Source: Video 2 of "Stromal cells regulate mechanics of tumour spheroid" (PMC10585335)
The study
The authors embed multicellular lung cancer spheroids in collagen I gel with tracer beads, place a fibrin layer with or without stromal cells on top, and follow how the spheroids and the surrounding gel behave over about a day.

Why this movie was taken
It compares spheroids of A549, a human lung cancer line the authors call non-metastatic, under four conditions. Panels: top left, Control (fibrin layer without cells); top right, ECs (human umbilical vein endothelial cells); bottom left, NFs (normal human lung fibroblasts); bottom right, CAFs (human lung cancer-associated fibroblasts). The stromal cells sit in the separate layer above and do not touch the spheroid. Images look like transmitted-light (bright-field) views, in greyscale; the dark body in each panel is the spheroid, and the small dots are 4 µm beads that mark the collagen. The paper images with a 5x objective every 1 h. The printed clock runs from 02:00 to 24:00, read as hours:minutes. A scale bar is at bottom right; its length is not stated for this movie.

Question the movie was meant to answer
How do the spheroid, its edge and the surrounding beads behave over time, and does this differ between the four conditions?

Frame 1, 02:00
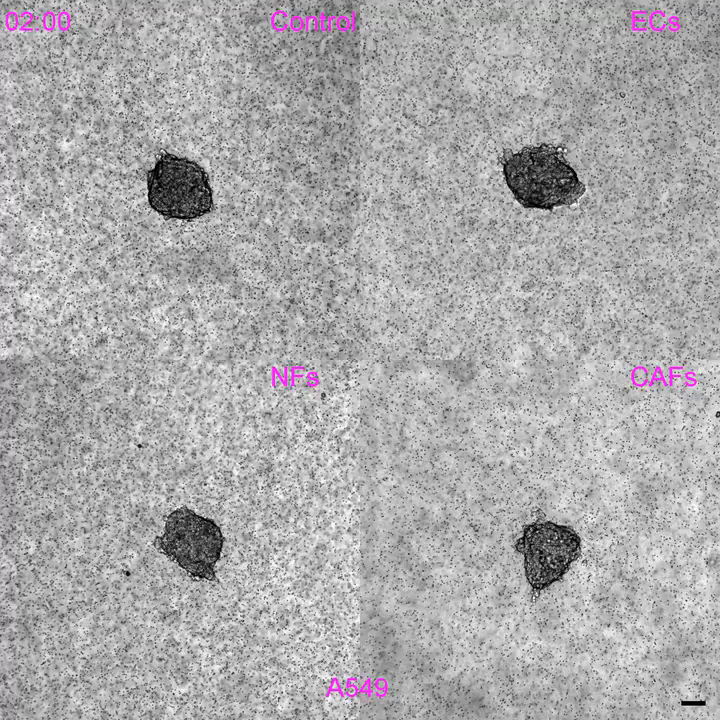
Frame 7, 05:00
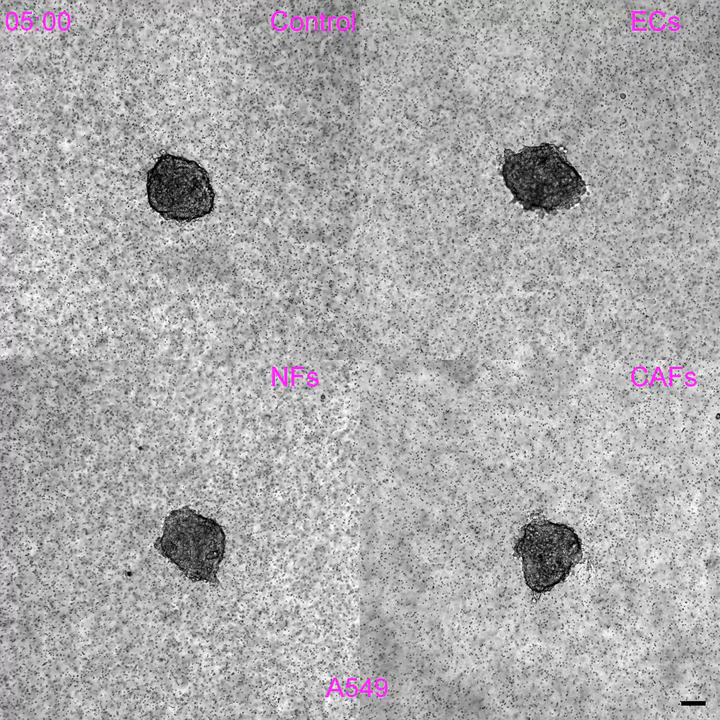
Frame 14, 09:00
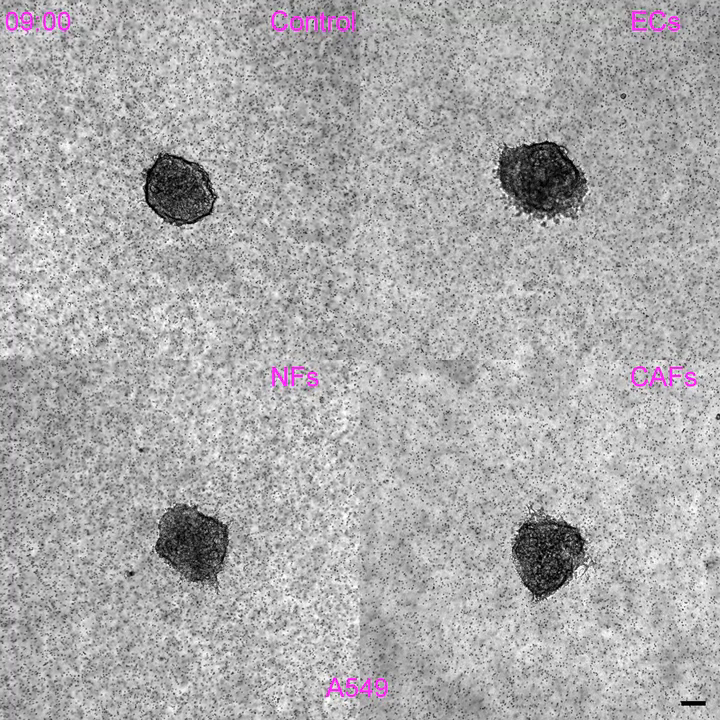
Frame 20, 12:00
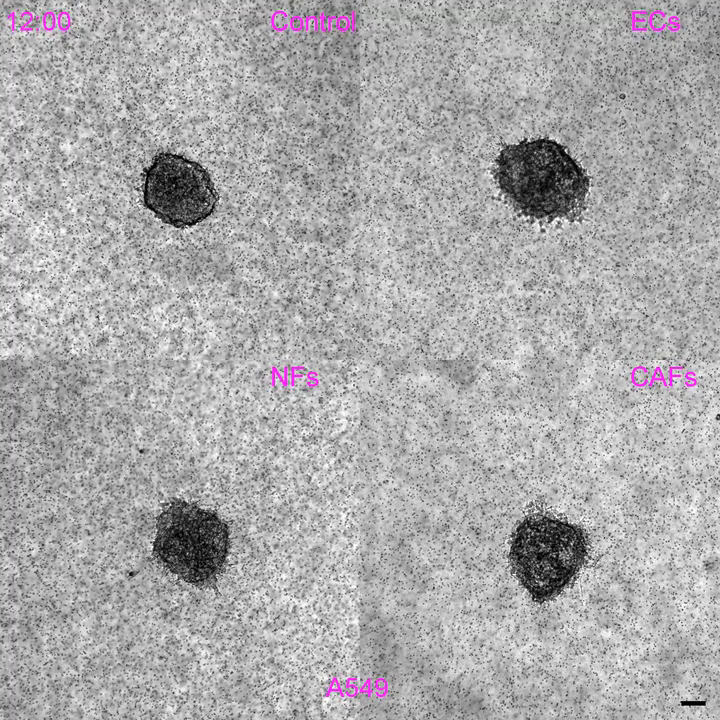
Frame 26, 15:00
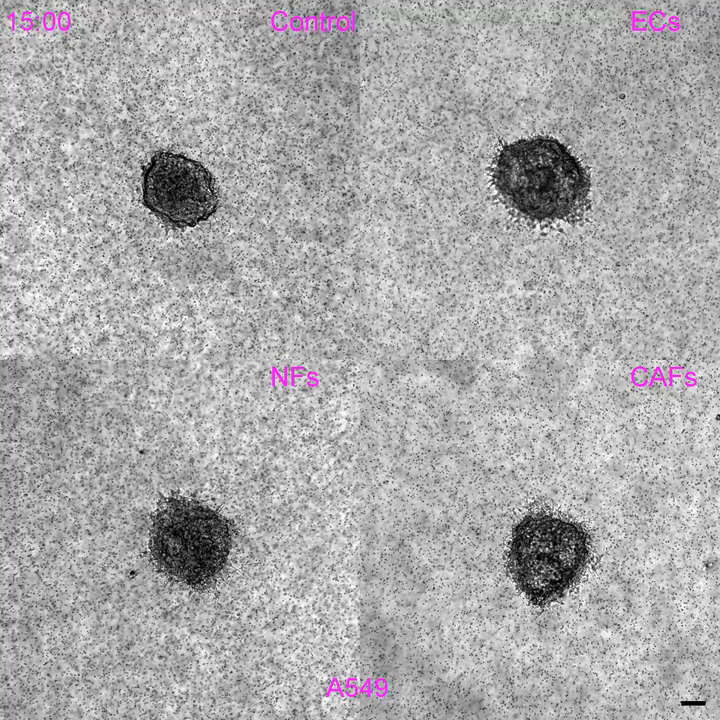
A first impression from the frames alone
The NF spheroid loses its pull as its spiky fringe develops. Seen: the NF gel moves in as strongly as the control's until about 12 h, then the rate halves and fades below 1% of the starting radius per three hours, while fine radial projections thicken and the outline grows fastest. A dark body far above the spheroid likewise makes most of its approach before about 12 h. This is a change within one spheroid, so starting shape and gel batch explain it less easily than they explain differences between panels. Inference: cells may switch from hauling fibres to threading through them, fibroblasts above may begin to counter-pull, or strained collagen may have stiffened. Outward pressure from expansion could also cancel the inward pull.

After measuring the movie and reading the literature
Tumour ball near fibroblasts stops pulling mid-day
In this one movie, a ball of lung cancer cells cultured below normal lung fibroblasts drew its collagen surroundings in as strongly as a fibroblast-free control for about 10 hours, then the inward movement almost stopped while its spiky edge grew; the source paper already plots the same curve as a 12-sample average.

One A549 spheroid beneath normal fibroblasts (n = 1) first draws the collagen inward and later almost stops, while its edge becomes a fringe of spikes. The first reader saw this correctly. With repeated frames removed and drift fitted out, beads 2.5 to 3 starting radii away moved in by 4.6, 4.2 and 4.2% of the radius in the first three 3-h blocks, then 2.3, 1.4, 0.7 and 0.3%; the control went from 3.6 only to 2.6. The rate declines gradually from about 10 h, in all four quadrants, and the method recovers artificial motions of 0.1%. A dark body above makes two thirds of its approach by 12 h. The outline grows fastest near 15 h.

The cause is untested, and the checks I could run do not favour spikes replacing pull. Across eight sectors of this spheroid, more fringe did not mean less remaining pull (r = +0.19). Hour-to-hour changes in pull and growth are nearly unrelated (r = -0.14). Pull fell below half its peak in 7 of 8 spheroids in both movies, but before the growth peak in only 4 of those 7; in 3 of 4 SK-MES-1 spheroids growth peaked within an hour of peak pull, one of them already shedding cells. I also withdraw my earlier statement that the slowdown clearly precedes the fringe: measured at the moving rim, the fringe starts before or with it.

Three readings stay open: cells pull less, the gel holds a steady pull, or expansion pushes back. Displacement alone does not set the limit, since the control gel goes further and the EC and CAF gels stop sooner. Bead speed is not force, and no force, stiffness or fibroblast-removal test exists here.

The source paper already contains the finding. Fig. 3c (n = 12) shows the NF curve on the control to about 13 to 14 h, then flat, with invasion rising in Fig. 3d. The text reports the negative relation and proposes a collective-to-single-cell switch. Fig. 4 shows less radial collagen at 24 h with NFs. Supplementary Fig. 7c, the raw NF displacements, could not be opened. Outside this paper, the nearest result is in CT26 spheroids, which contract collagen, then invade, then nearly stop contracting while invasion goes on.

What is left is small: NFs may end pull late where ECs and CAFs weaken it early. Cutting or relaxing the gel at 10 and 20 h and measuring recoil would separate lost force from held force.

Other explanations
(1) Gel stiffening or saturation under held force (about 25%). For: NF had moved the gel 14% R0 by 12:00; a steady pull gives no further motion. Against: control passes 15% and reaches 22.6%, while ECs and CAFs fade at about 4-6%, so displacement alone does not set the limit in these 4 A549 spheroids; radial alignment at 24 h is lower, not higher, with NFs. Local stiffness not measured.
(2) Outward push from expansion cancels the pull (about 25%). For: NF 2-2.5 R0 ring goes outward late (+0.8% at 20:00-23:00); far ring reverses in SK-MES-1 NFs and CAFs as they expand; NF has the largest final area. Against: far ring slows from about 10-11 h, before any reversal; near ring may be contaminated by fringe; the control gel keeps moving in while expanding. Push and pull fields would need separating in 3D.
(3) Fibroblasts above counter-pull (under 5%): all quadrants slow alike and ECs also fade; out-of-plane pull is not testable in 2D.
(4) Drift, focus or tracking loss (under 3%): correlation 0.96-1.00 and known motion recovered.

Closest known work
Nearest: PMC10585335 (source, opened): same experiment and same averaged curve with the same proposed link. Left as new: only hourly within-spheroid timing in one movie.
PMC4896628, Kopanska 2016 (passages opened): CT26 spheroids contract collagen before invading (onset 9-12 h), then contraction decelerates almost to a stop while invasion continues; push near the surface, pull further out. Differs: cell line, no stroma, deceleration after about 30 h.
PMC4791242, Jimenez Valencia 2015 (passages opened): HT1080 pull large in the first 7 h, 9-fold lower by day 3. Same direction, slower, no stroma.
PMC7192581, Mark 2020 (passages opened): later collective force guided by matrix feedback; other cell types.
PMC13768457 (passages opened): MDA-MB-231 regions with earlier protrusions pull matrix earlier, the opposite coupling.
PMC11665421: abstract opening only.

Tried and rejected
Withdrawn: 'decline starts about 5 h before the fringe'. That came from a fixed ring starting at 1.5 R0; measured just outside the moving rim, fringe texture rises from about 07:00-11:00. A check returned nothing and was replaced by faster code. First dark-body track jumped; redone. The fixed-ring fringe measure failed in SK-MES-1 ECs, NFs, CAFs. The automatic peak-pull time for NF (03:30) is the first-hour transient and is not used. SK-MES-1 near-ring values are probably contaminated by invading cells (minimum correlation 0.64-0.79); far ring used instead. Drift, focus and repeated frames rejected as causes.

